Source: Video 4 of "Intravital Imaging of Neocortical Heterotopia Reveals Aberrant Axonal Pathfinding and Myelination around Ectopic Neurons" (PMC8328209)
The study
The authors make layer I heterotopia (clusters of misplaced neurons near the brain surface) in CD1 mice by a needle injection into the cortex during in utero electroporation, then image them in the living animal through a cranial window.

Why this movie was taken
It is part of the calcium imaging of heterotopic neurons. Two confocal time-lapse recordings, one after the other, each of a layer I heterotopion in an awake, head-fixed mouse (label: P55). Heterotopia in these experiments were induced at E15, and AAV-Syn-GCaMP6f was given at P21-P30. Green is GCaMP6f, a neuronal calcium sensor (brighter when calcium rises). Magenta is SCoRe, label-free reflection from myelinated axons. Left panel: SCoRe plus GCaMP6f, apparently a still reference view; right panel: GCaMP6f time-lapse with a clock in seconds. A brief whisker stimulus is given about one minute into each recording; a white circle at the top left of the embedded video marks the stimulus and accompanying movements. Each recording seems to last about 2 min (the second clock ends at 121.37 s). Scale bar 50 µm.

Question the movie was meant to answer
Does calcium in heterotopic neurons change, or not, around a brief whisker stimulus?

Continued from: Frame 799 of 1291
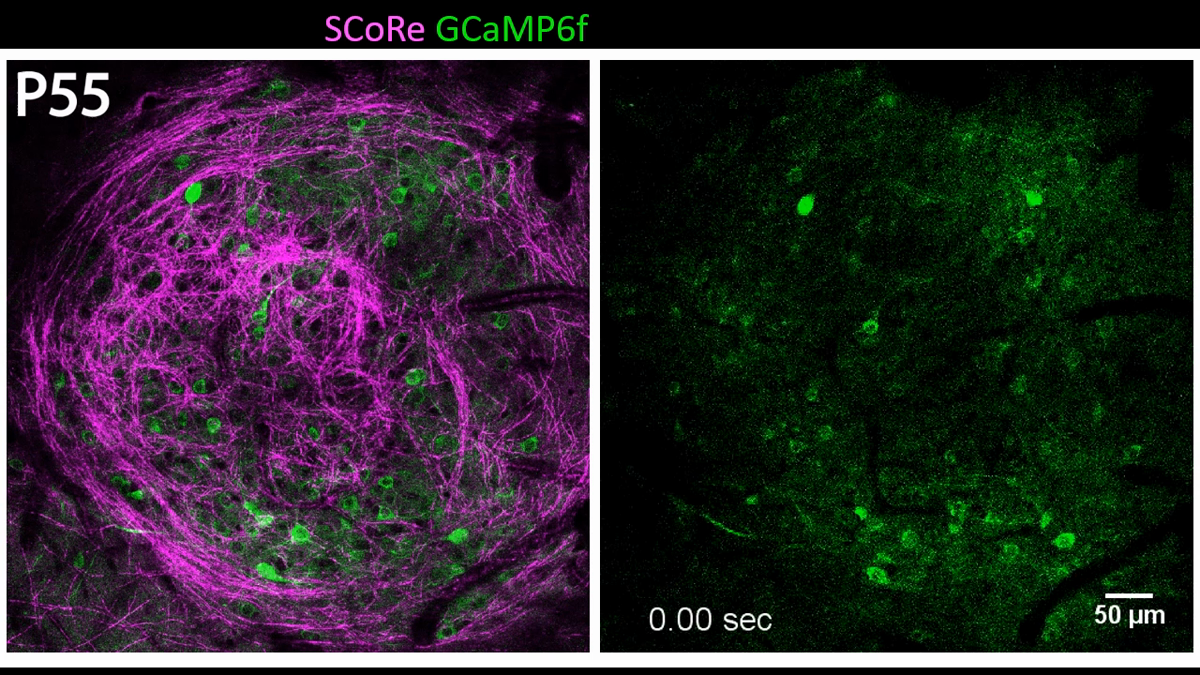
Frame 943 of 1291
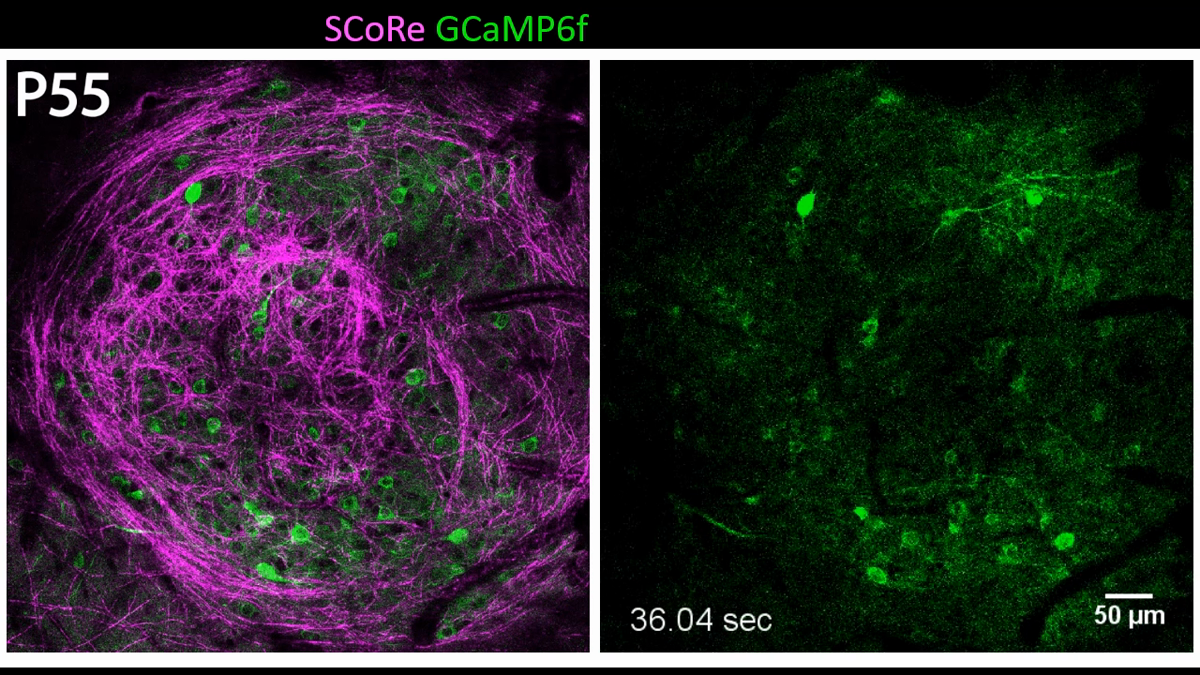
The second heterotopion is also active without the stimulus, and its neurons fire mostly singly or in small local groups. At 6 s a neuron near the lower right lights up with several radiating, probably dendritic, processes and is dim again by 12 s, when a lower-left core soma becomes a bright ring, itself gone by 18 s. Near 30 s another lower-left neuron brightens with its process, as does the fibre at the margin. Such brief, staggered rises fit separate spike bursts.

Near the upper right, branching processes brighten at 24 s, fade by 26 s, then return at 35 to 36 s with a neighbouring soma and its long process. The neuropil there rises by about half at 35 s, suggesting shared local input. A weaker lift, about a fifth, reaches the left, central and right parts half a second earlier, so this may be a small cluster-wide episode centred on the upper right.

The filled upper-left soma barely changes, although display saturation could hide fluctuations. Long AAV expression can load GCaMP6 into the nucleus, a sign of an unhealthy cell [PMC4177405], so overload or chronically high calcium is likely. Fine processes beside it come and go while the tissue keeps its position, so separate branches or neighbours probably light up in turn.

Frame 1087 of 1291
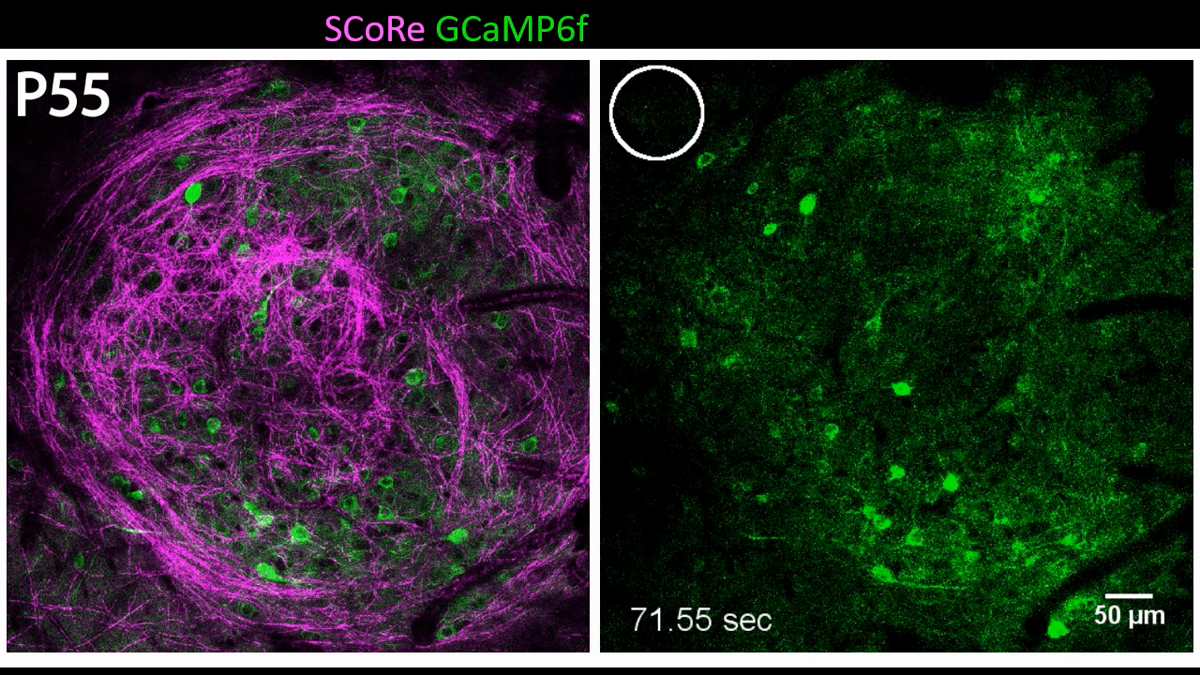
The second heterotopion responds to the whisker-stimulus period with a broad calcium rise that exceeds anything in its preceding minute. The mark reads "Stimulus" from 60.4 to 62 s. The neuropil is little changed at 61 s but up by a third to a half everywhere by 62 s, with a central soma lighting up that was not evident before. It peaks near 65 to 66 s, at about 60 to 100% above rest, as many somata fill, including one beyond the lower-right vessel. The tissue does not move until about 66 s, so displacement cannot explain the onset. This suggests widespread synaptic input and, with the first example, strengthens a link to the stimulus period, though touch, arousal and movement remain inseparable.

The rise lasts: at 71.6 s the neuropil is still roughly 40 to 80% up and the central soma remains filled. By then the tissue has shifted several micrometres and the capillary loop has lost its outline, so single-cell gains after 66 s are uncertain. The filled upper-left soma again does not brighten.

Before this, one brief unprompted episode occurred. At 45 to 46 s the neuropil rose by a fifth to a half across the cluster, a soma beside the capillary loop filled with its process, and a right-side neuron with long branches followed at 47 s. It was over by about 48 s.

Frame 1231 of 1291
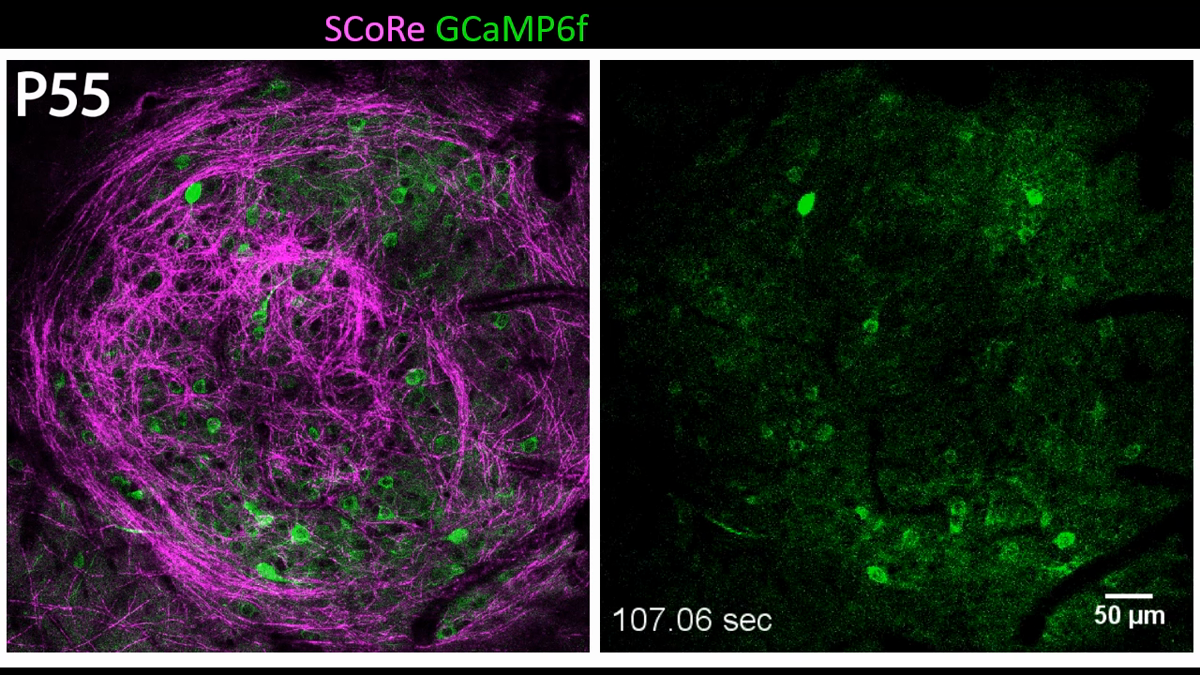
The second heterotopion leaves its stimulus-period rise and returns gradually to sparse, cell-by-cell firing, with no further shared rise of comparable size up to 107 s. The neuropil holds near its plateau to about 74 s, drops sharply as the mark ends at about 75 s, and is still some 15 to 25% above rest at 80 s, with a small lift near 84 s, before settling over the next 15 s or so. This fits synaptic drive that ends and leaves a tail of weaker activity. The tissue is back in place by 75 s and the capillary loop regains its outline, so some bright somata at 71 s probably just left the focal plane. The central soma goes from filled to a ring and then dims between 74 and 82 s in the same spot, a calcium decline outlasting the mark by several seconds.

Neurons then take turns. The right-side neuron that fired after the 45 s episode lights up again with its branching processes at 77 s and fades by 83 s; left-edge and right-side somata fill at about 89 s and are dim by 95 s. A looping upper-left fibre brightens near 88 s and again at 101 s, the same path each time. Upper-right neurons and processes fluctuate locally, while several lower-core somata stay steadily bright. As in the first example, no obvious lasting change follows.

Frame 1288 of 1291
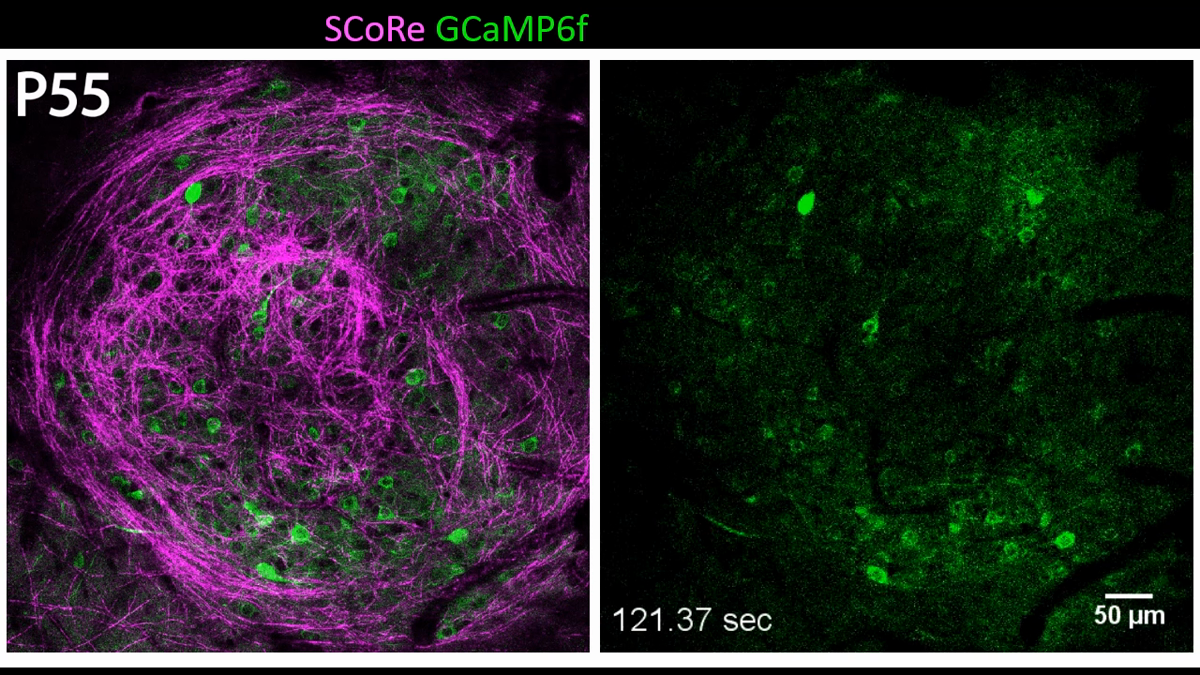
The second heterotopion ends in its sparse state, with no strong cluster-wide calcium rise and neuropil close to rest to 121 s, apart from a weak lift of about a fifth in the lower core and right side near 118 s. The lower-core and lower-right somata and the always-filled upper-left soma hold nearly steady, so their brightness says little about firing. Changes are local: branching upper-right processes brighten at 115.5 s along the path they took at 24 s, a lower-left neuron flashes at the same moment, and the central ringed neuron shows a short process, probably a dendrite, while a soma touching it brightens near 118 s. The tissue stays in place, so brief calcium rises are the better explanation than slow drift.

This cluster had one clear unprompted shared rise, at 45 s, and a weaker one near 35 s; both lasted a second or two, while the stimulus-period rise was larger and lasted more than ten seconds. The first cluster also had unprompted rises, and its stimulus-period rise was likewise the largest and longest. Both then returned to individual firing. That suggests heterotopic neurons receive shared input, probably through local and long-range axons, but one stimulus each, with accompanying movement, cannot separate touch from arousal or motor signals.

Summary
The heterotopia are balls of misplaced neurons, wrapped and crossed by myelinated axons. Spikes let calcium into these neurons and brighten GCaMP6f, which dims as calcium is cleared. Activity took two forms: single neurons brightening for seconds at different times, and shared rises in neuropil and many somata, probably from common synaptic drive.

In the first heterotopion, individual firing was present from the start, with weak patchy lifts from 12.7 s and clear shared rises at 27 and 41 to 42 s, each over within about three seconds. With the stimulus label at 59.9 to 61 s, the neuropil rose by 60.4 s, reached two to two and a half times rest near 68 s, and settled only by about 92 s. Another brief unprompted rise came at 114 s.

The second heterotopion showed mostly single-cell or local activity, with a weak lift near 35 s and a brief shared rise at 45 to 46 s. With the stimulus label at 60.4 to 62 s, a broad rise began between 61 and 62 s, peaked near 65 s, held to about 74 s and then decayed over some 20 s. Tissue moved only later, from about 70 s in the first and 66 s in the second.

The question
Yes, calcium changes: both heterotopia rise broadly within about two seconds of the stimulus label appearing, in frames 394 to 397 in the first and 1045 to 1048 in the second, and each rise is the largest and longest of its recording. The onset precedes visible tissue displacement, so it is not a motion artefact. Not every cell follows at once: the first cluster's brightest neuron fills only by 66 s, and the second's filled upper-left soma does not brighten.

The movie answers partly. It shows a change timed to the stimulus, but not that touch itself caused it. Each recording has one stimulus with accompanying movement, and both heterotopia also rise unprompted (27, 41 and 114 s in the first, 45 s in the second). In normal barrel cortex, running with whisking raises activity without any touch [PMC6565743]. Neither recording shows an obvious lasting change in activity.

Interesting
First, shared rises recur without a marked stimulus in both heterotopia, and in the first they include neurons across the large vessel and tissue outside the belt. Heterotopic and neighbouring neurons may share arousal or motor input. I am moderately confident, since the tissue does not move during these rises. In the study's separate spontaneous recording, GCaMP6f also lifts briefly in both a heterotopion and layer II/III while its tdTomato reference stays within 3%. Pupil, running and whisker tracking, with many stimulus and sham trials, would test this.

Second, upper-right neurons and processes in the second heterotopion light up together at 24, 35 and 115 s, with the local neuropil strongest at 35 s. This could be a locally connected subnetwork or a distinct input zone. Confidence is low to moderate. Correlation analysis over long recordings, paired recordings or input tracing would help.

Third, myelinated axons form a curved belt around both clusters and a tangle inside, whereas uninjected layer I in another of the study's movies has only sparse, fairly straight ones. The belt could be passing axons displaced by the cluster, while the tangle could include its inputs or outputs. The arrangement is clear, its origin is not. Anterograde and retrograde tracing, with SCoRe imaging from earlier ages, could tell.

